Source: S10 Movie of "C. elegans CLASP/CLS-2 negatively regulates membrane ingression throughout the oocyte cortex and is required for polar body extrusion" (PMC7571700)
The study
The authors use live imaging of C. elegans oocytes to ask how meiotic spindle structure relates to polar body extrusion in meiosis I, comparing control oocytes with oocytes lacking one of three proteins needed for normal spindle assembly: CLS-2 (CLASP), KLP-18 (kinesin-12) or MEI-1 (a subunit of katanin, which severs microtubules).

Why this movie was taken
It is one of two example movies of the oocyte membrane after mei-1 knockdown by feeding RNAi. The oocyte was imaged ex utero, from a worm cut open in buffer, by spinning disk confocal. mCherry::PH marks the plasma membrane (shown in black); GFP::H2B marks histone, so chromosomes (magenta). Single panel: five focal planes, 1 µm apart, covering most of the meiotic chromosomes; membrane is sum projected, histone maximum projected. The methods give one image every 10 s; 47 frames would then span about 7 min 40 s. Playback is stated as 5 frames per second. No clock or scale bar is visible in the two frames checked.

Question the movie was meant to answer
What do the plasma membrane, near the chromosomes and around the rest of the oocyte, and the chromosomes do over time during meiosis I when MEI-1 is depleted?

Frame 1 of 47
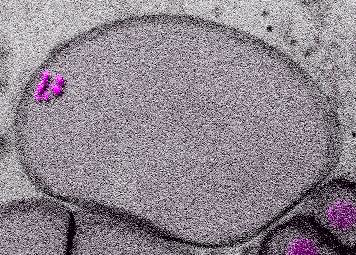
This is a C. elegans oocyte in meiosis I, a large cell that normally discards half of its homologous chromosomes into a tiny polar body. Six bivalents are usually held on a small spindle, without centrosomes, at the cortex. In normal anaphase, shallow furrows form over much of the oocyte surface, while an actomyosin ring assembles over the spindle; the membrane ingresses there around the outer chromosome set and pinches it off. Katanin's MEI-1 subunit severs microtubules, and other work shows that without it spindles fail to become properly bipolar and often lie poorly against the cortex. The experiment asks whether the membrane can still furrow and extrude a polar body with such a spindle.

At the start, the H2B-marked chromosomes are condensed and sit just inside the membrane at one end of the oocyte. They form two uneven groups, a longer row nearer the cortex and a shorter cluster deeper in. This might be early separation, but bivalents scattered on a disorganised spindle would look similar, and the spindle itself is unlabelled. The PH-marked membrane is smooth, with no furrow near the chromosomes or elsewhere; the broad concavity lies where neighbouring cells press on the oocyte. So cortical contraction has probably not begun. Some neighbours have round, diffuse nuclei, as expected of interphase cells, probably of an embryo.

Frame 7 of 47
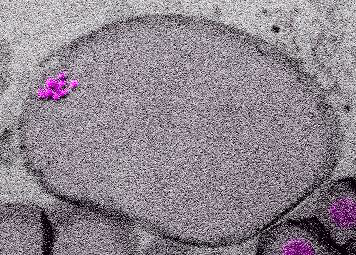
The bivalents lose their two-group arrangement over this minute and become one irregular, knobbly cluster, still next to the same stretch of cortex. The change is gradual: the gap between the rows fills from about the third frame on, and small H2B-marked bodies then project from the deeper side. This weakens the early-separation reading in my first note, because anaphase sets should move steadily apart. More likely, microtubules on a poorly organised spindle are shifting the bivalents without two poles to align them, as expected without MEI-1. Rotation of the group could also make the rows overlap in projection.

The oocyte has no deep furrow. In the last two frames the PH-marked membrane beside the chromosomes and on the opposite shoulder looks less even, possibly the first weak cortical contraction. However, the outline blurs more widely and a neighbour's boundary also broadens and shifts, so a change of focus or slight movement of the sample could explain it.

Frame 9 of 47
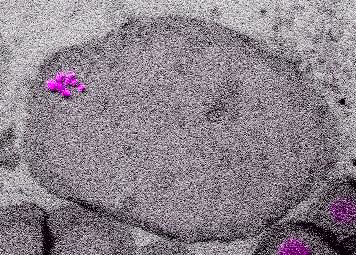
The oocyte cortex now appears to be contracting, which would mean the oocyte is entering anaphase even though its chromosomes never lined up. Within about 20 s the smooth PH-marked outline becomes angular: the membrane bends inward on one flank of the chromosomes, first as a slight step and then as a broad, shallow dent, leaving a rounded shoulder over them. This supports the weak contraction I suggested earlier. Actomyosin pulling across the cortex is the likely cause, although myosin is unlabelled.

Faint PH-marked patches also appear away from the outline, near the middle of the oocyte. They may be shallow furrows seen face-on, but the outline blurs and draws in at the same time, so the focal planes may simply have come closer to the oocyte surface.

The chromosomes keep nearly the same arrangement, with one body still apart on the deeper side. They shift slightly inward along with the nearby membrane, and do not separate into two sets. No furrow encloses them yet.

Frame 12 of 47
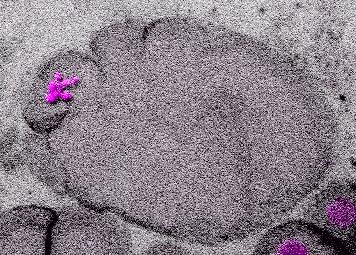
The oocyte cortex is now contracting strongly, and the membrane is starting to enclose all the visible chromosomes in one large lobe. Within about 30 s the dent on one flank becomes a sharp cleft. A second furrow forms on the other flank and folds inward under the chromosomes, with dense PH signal where membrane probably doubles up or lies steeply. This confirms cortical contraction. The lobe is much wider than the chromosome cluster, so a contractile ring, if these clefts are its two edges, has probably assembled far from the chromosomes, perhaps around a broad, disorganised spindle.

Contraction is not confined to the chromosome end. Another furrow cuts in farther along the same side, making a neighbouring lobe without chromosomes, and small shallow steps roughen the surface that faces the neighbouring cells. The end opposite the chromosomes has no deep furrow. The faint central patches I noted earlier have not become clear furrows.

The chromosomes rearrange into a branched mass with arms pointing into the oocyte, but do not split into two sets. The lobe is still broadly open to the oocyte, so extrusion is not complete.

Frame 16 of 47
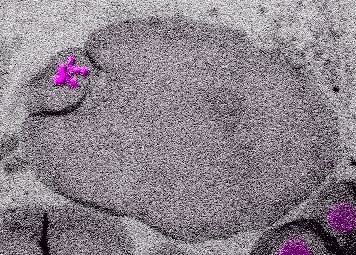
The oocyte is cutting off a large pocket with all the visible chromosomes inside, while its other furrows relax. Over about 40 s the PH-marked furrow on one flank lengthens into a dense curve that sweeps beneath the chromosomes, probably two membranes pressed together. The opposite furrow also deepens toward it, later and less far. The oocyte beside the pocket bulges outward, so the pocket stops protruding and lies nearly flush with the surface. A ring tightening between the two furrows would explain this, but only a faint membrane spans the remaining deep-side gap, so closure is unproven.

The chromosome-free lobe behaves differently. Its far furrow briefly deepens and then disappears, while a membrane line runs from the pocket's opposite furrow across the lobe's base, as if that furrow were undercutting the lobe too. Within another 10 s the line is reduced to a short stub at the furrow tip and the surface is smooth. Shallow notches scallop the surface facing the neighbouring cells for about 20 s, then flatten as well. Such regression resembles the transient cortical furrows of normal anaphase, although part of a furrow may have left the focal planes.

The chromosomes keep their branched arrangement, shifting and tilting with the pocket. Without separation into two sets, closure here would leave the oocyte few or no chromosomes.

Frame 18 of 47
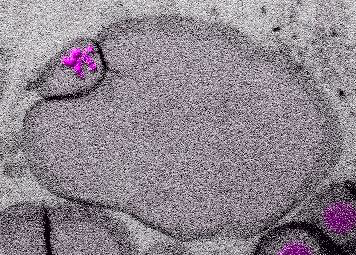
The oocyte now appears to have enclosed all its visible chromosomes in one oversized polar body-like compartment. Within about 10 s the two furrows meet beneath the chromosomes, and the PH-marked membrane forms a continuous boundary that persists and sharpens in the next frame. The focus steps to a slightly different level in that next frame, so the boundary is continuous at both levels. This strongly supports the ring closure I left unproven. Cytoplasm could still connect through a narrow neck or outside the imaged planes, so abscission is not shown. A faint membrane thread runs from the deep side into the oocyte. It leaves from the same corner as the line that crossed the base of the chromosome-free lobe, so it is probably the last remnant of that retracting furrow.

The oocyte surface beside the pocket rounds up and the cleft at that edge opens, as if the two are becoming separate bodies, while the pocket narrows to a tapered end.

The chromosomes stay in one branched cluster at the other end, leaving much of the pocket as chromosome-free cytoplasm. The membrane has thus closed around them without visible segregation; no H2B signal remains in the imaged oocyte cytoplasm.

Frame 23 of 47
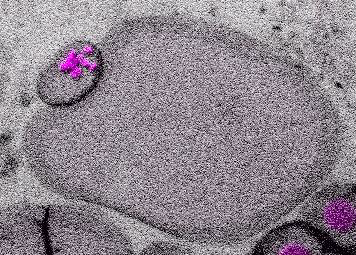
The oversized polar body is rounding up into its own compact body, while the oocyte relaxes after its contraction. Over about 50 s the pocket loses its tapered end and becomes a smooth oval with PH-marked membrane all round it, most of the change falling in about 10 s midway. Cortical tension acting on a closed volume would produce this, which strengthens the closure reading, although a narrow cytoplasmic link outside the imaged planes is still possible. The thread running into the oocyte fades within about 20 s, so the remnant has probably been resorbed or left focus. A small PH-marked body remains outside where the tip was, perhaps membrane shed as the tip retracted.

The oocyte surface is smooth with no new furrows, and its bend against the neighbouring cells flattens, consistent with cortical contraction ending.

The chromosomes stay clustered at one end of the pocket, shifting slightly into more distinct clumps without forming two sets. No H2B signal appears in the imaged oocyte cytoplasm, so the visible chromosomes remain in the polar body.

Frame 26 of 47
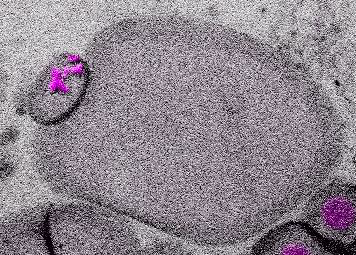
The oversized polar body stays closed and holds all the visible chromosomes, so the enclosure has not regressed over these 30 s. The PH-marked membrane remains dense where the polar body faces the oocyte, probably because two membranes lie against each other there, and thinner on the free side. The oocyte bulges at one shoulder beside the polar body and draws in slightly beyond its other end. The polar body shifts and tilts in that direction, as expected if the soft oocyte is settling into a new shape. There is no new furrow.

The small PH-marked body outside now lies against the polar body's tip, mainly because the polar body moved toward it. My idea that it was shed is therefore uncertain; it could still be tethered, or be unrelated.

The chromosome cluster gradually loosens: one small H2B-marked body parts from the rest at the far end, and an arm swings toward the oocyte side. The tilt of the polar body could explain part of this, and the uneven pieces do not look like two anaphase sets.

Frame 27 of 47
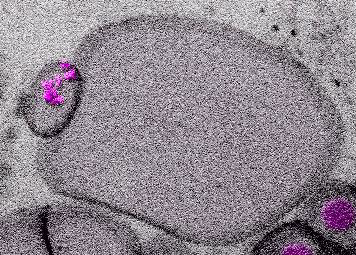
The polar body remains closed and is carried along the oocyte surface as the oocyte continues to change shape. Within about 10 s the oocyte shoulder beside it bulges farther out, while the polar body shifts away from that shoulder and turns more upright. It moves as a unit with its chromosomes and keeps its oval form, as expected of a separate, tense body pushed by a soft neighbour. The PH-marked membrane on its free side is easier to trace, but other boundaries also sharpen, so focus probably changed slightly. No new furrow forms.

The small PH-marked body outside stays almost in place while the polar body swings past, so it now touches the free side rather than the tip. This weakens the idea that it is tethered to the tip.

The chromosome arm nearest the oocyte now looks nearly detached from the main cluster and closer to the small separate piece. Tilting could cause this, and all visible H2B signal remains in the polar body.

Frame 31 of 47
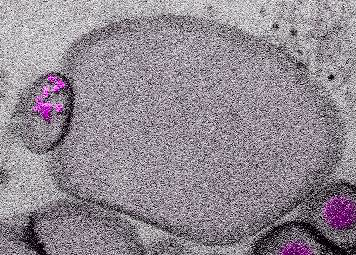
The polar body stays closed with all the visible chromosomes inside, while the soft oocyte keeps changing shape beneath it. Over about 40 s the oocyte shoulder beside the polar body fills out and the surface beyond its other end draws in. The polar body slides in that direction without losing its oval form. Residual cortical tension could drive this, although the neighbouring cell below also shifts, so settling of the preparation may contribute. The oocyte forms no new furrow.

The chromosomes rearrange locally within the polar body. The small end piece and the nearby arm join within about 10 s into a hook against the membrane, briefly set apart from the main cluster, then closer to it again. Another small body on the oocyte side becomes more distinct. This back-and-forth argues against anaphase and suggests loosely held chromosomes, with tilt contributing.

The small PH-marked body outside fades into the free side as that membrane blurs, so it may simply have left focus.

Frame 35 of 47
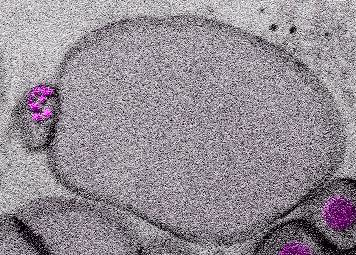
The polar body stays closed, with all visible chromosomes inside, and now sits more on the oocyte surface than in a hollow. Over the first 30 s it turns more upright and keeps its oval form. In the last 10 s it looks abruptly narrower and shorter, and the dense PH-marked membrane facing the oocyte weakens. The oocyte outline sharpens at the same moment, so the planes probably now cut a different level of the polar body; real shrinkage or leakage need not be invoked. The oocyte surface beneath it bulges outward and forms no furrow, as expected of a cortex that is rounding up.

The chromosomes loosen into two uneven groups of separate bodies, clearest about 20 s in, then appear as a single curved chain. That reversal again argues against anaphase, although the tilt and the new focal level contribute.

A faint bulge reappears briefly on the free side, so the small outer body probably had only left focus.

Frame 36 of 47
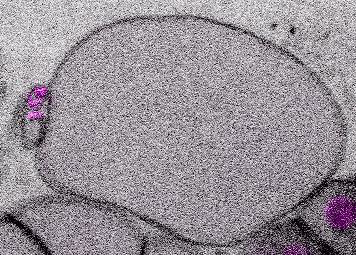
The polar body remains closed on the oocyte surface, with all visible chromosomes still inside. Within about 10 s the oocyte bulges farther out beside the polar body's chromosome-free end, toward the neighbouring cell below, and pushes the polar body slightly outward. Part of this is probably real settling of a soft, relaxed oocyte. However, the whole PH-marked outline becomes thinner and slightly wider, and a neighbour's nucleus dims, so the planes probably now lie nearer the oocyte's middle. The polar body narrows at the same time, so it is probably being cut off-centre rather than losing volume. No furrow forms.

The chromosomes now form a narrower chain, with one short H2B-marked bar set apart toward the empty end. Part of the cluster may lie outside the planes, so the smaller H2B area does not show chromosome loss, and the uneven pieces do not show segregation. The imaged oocyte cytoplasm still has no H2B-marked chromosomes.

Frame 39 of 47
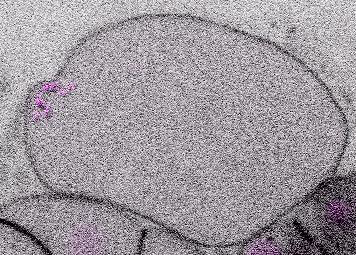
The oversized polar body is collapsing back into the oocyte, so extrusion is failing and the visible chromosomes return to oocyte cytoplasm. Within about 10 s, the PH-marked partition disappears at the chromosome-free end, leaving a stub beside the chromosomes while the oocyte outline runs straight into the polar body's free side. The stub shrinks over the next 10 s and is then gone, leaving a shallow outward bulge. Neighbouring nuclei keep the same brightness through the first 20 s, so focus held steady and the partition was really lost. A faint H2B-marked arm already shows on the oocyte side of the shrinking stub, which suggests that the compartments are open to each other.

My "closed" reading was therefore probably wrong about permanence: a narrow cytoplasmic link likely remained and reopened without abscission, although membrane refusion is possible.

The focal level jumps in the last frame, when some neighbouring nuclei dim and another appears. The chromosomes now look like a longer hooked chain with an arm reaching deeper into the oocyte. Part of this spreading may be freedom from confinement and part a new view of the same cluster. No two sets form. A very faint H2B-marked patch also comes into view much deeper in the cytoplasm.

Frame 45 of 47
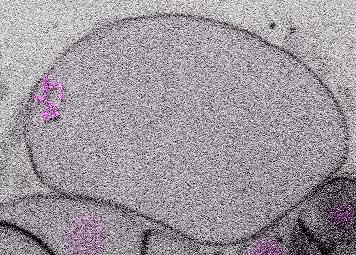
The failed polar body is now fully reabsorbed, and the oocyte keeps its main chromosome group. Over this minute the last notch beside the chromosomes smooths out, mostly within the first 20–30 s, and the bulge merges into an evenly curved, PH-marked surface. Neighbouring nuclei dim and brighten as focus drifts, yet no partition reappears at any of these levels, which strengthens regression over a focal explanation. The oocyte forms no new furrow, so cortical contraction has probably ended, with tension rounding the surface.

The chromosomes draw back together beneath the cortex. The arm that reached into the oocyte first parts as a separate piece, lies alongside the main chain for about 20 s, then closes in as the group becomes a more compact, knobbly cluster. Remaining spindle microtubules may hold and gather them, though tilt and focus contribute. That approach is opposite to anaphase, and the brief two-part look does not show segregation.

The faint H2B-marked patch deeper in the cytoplasm stays visible for the first 30 s and then drops out as focus drifts. It is much dimmer than the bivalents and apart from the arm, so it may be a stray chromosome at another level or, if the oocyte is fertilised, sperm chromatin. An oocyte left this way would probably retain excess maternal chromosomes.

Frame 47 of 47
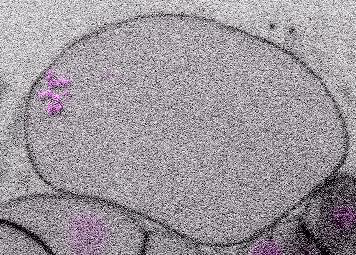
The oocyte ends the movie with its main chromosome group back inside under the cortex and no polar body. Over these last 20 s the PH-marked membrane beside the chromosomes rounds out a little more, probably as cortical tension evens out, and no furrow returns. The chromosomes stay in one branched cluster, with small arms shifting and no split into two sets, so there is still no sign of anaphase.

The faint H2B-marked patch deeper in the cytoplasm is back in both new frames. If it is the same body I noted a minute earlier, it now lies about a third closer to the cluster. It could be a stray bivalent coming back into focus. It could also be sperm chromatin, if the oocyte is fertilised: in other work, katanin depletion lets sperm contents travel farther and be captured by the meiotic spindle (PMC11288632). Its approach rests on a few frames with drifting focus, so this is a guess.

Overall, in this MEI-1-depleted oocyte the cortex could furrow and enclose unsegregated chromosomes, but the enclosure did not last, probably because abscission failed.

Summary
In normal meiosis I, the oocyte contracts its cortex at anaphase, and an actomyosin ring over the spindle pinches off one chromosome set. Here MEI-1 was depleted, which in other work leaves spindles apolar (PMC11288632). Times assume one frame per 10 s. The bivalents began in two uneven groups under a smooth cortex and merged into one irregular cluster by about 1 min. The cortex bent inward beside them from about 1 min 10–20 s. By 1 min 50 s deep furrows flanked them; a chromosome-free lobe beside them, and shallow notches facing the neighbouring cells, formed and then regressed. The two furrows met beneath the chromosomes at about 2 min 40–50 s, enclosing all the visible ones in an oversized polar body. This rounded up and persisted for about 3 min, then lost its partition at about 6 min to 6 min 20 s. The chromosomes returned to the oocyte and lay under a smooth cortex by 7 min 40 s. Inside the polar body they parted into two uneven groups for about 20 s (near 4 min 30 s) and rejoined; they never separated lastingly. Abscission probably failed, although myosin, microtubules and the ring were unlabelled.

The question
The movie answers the question clearly for this oocyte, within the imaged planes. Without MEI-1, the membrane still furrows, both beside the chromosomes and farther along the cortex (frames 9–15). It encloses the visible chromosomes in one large pocket (frames 16–18), which stays apparently closed through frame 36 and then regresses (frames 36–39), leaving no polar body (frames 45–47). Focus held steady while the partition vanished (frames 36–38), so the loss is real. The chromosomes rearrange but do not segregate. The movie answers only partly whether the polar body was ever sealed, and whether furrowing elsewhere is normal in strength: five planes cover little of the oocyte, and a companion control oocyte also makes a deep, transient furrow away from its spindle. In the companion mei-1(RNAi) membrane movie a pocket also closes briefly and regresses, but two oocytes cannot show how often extrusion fails, and depletion by RNAi may be incomplete.

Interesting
First, the enclosure collapsed within about 20 s after holding for about 3 min. A narrow cytoplasmic link may have reopened, perhaps because no normal midbody formed. I am confident of regression, less so of the cause. Imaging full volumes with a ring or midbody marker, and photoactivating a cytoplasmic dye in the polar body, would test whether it was connected.

Second, the pocket was much wider than the chromosome cluster, while a chromosome-free lobe nearby regressed early. Spindle microtubules or chromatin may set where the ring forms and help sustain it. In a companion myosin movie of another MEI-1-depleted oocyte, a ring starts wider than the whole chromosome group and narrows onto it, which fits. Imaging tubulin with myosin, and comparing ring width with spindle width across oocytes, would test it.

Third, a faint H2B-marked body deeper in the cytoplasm (frames 39–42 and 46–47) seems to come nearer the chromosomes. It may be a stray bivalent or sperm chromatin; other work found that katanin loss lets the spindle capture sperm contents (PMC11288632). My confidence is low, because focus drifts over these frames, which also clouds the apparent spreading and regathering of the main cluster after release. Full volumes with a sperm marker and tubulin would test it.

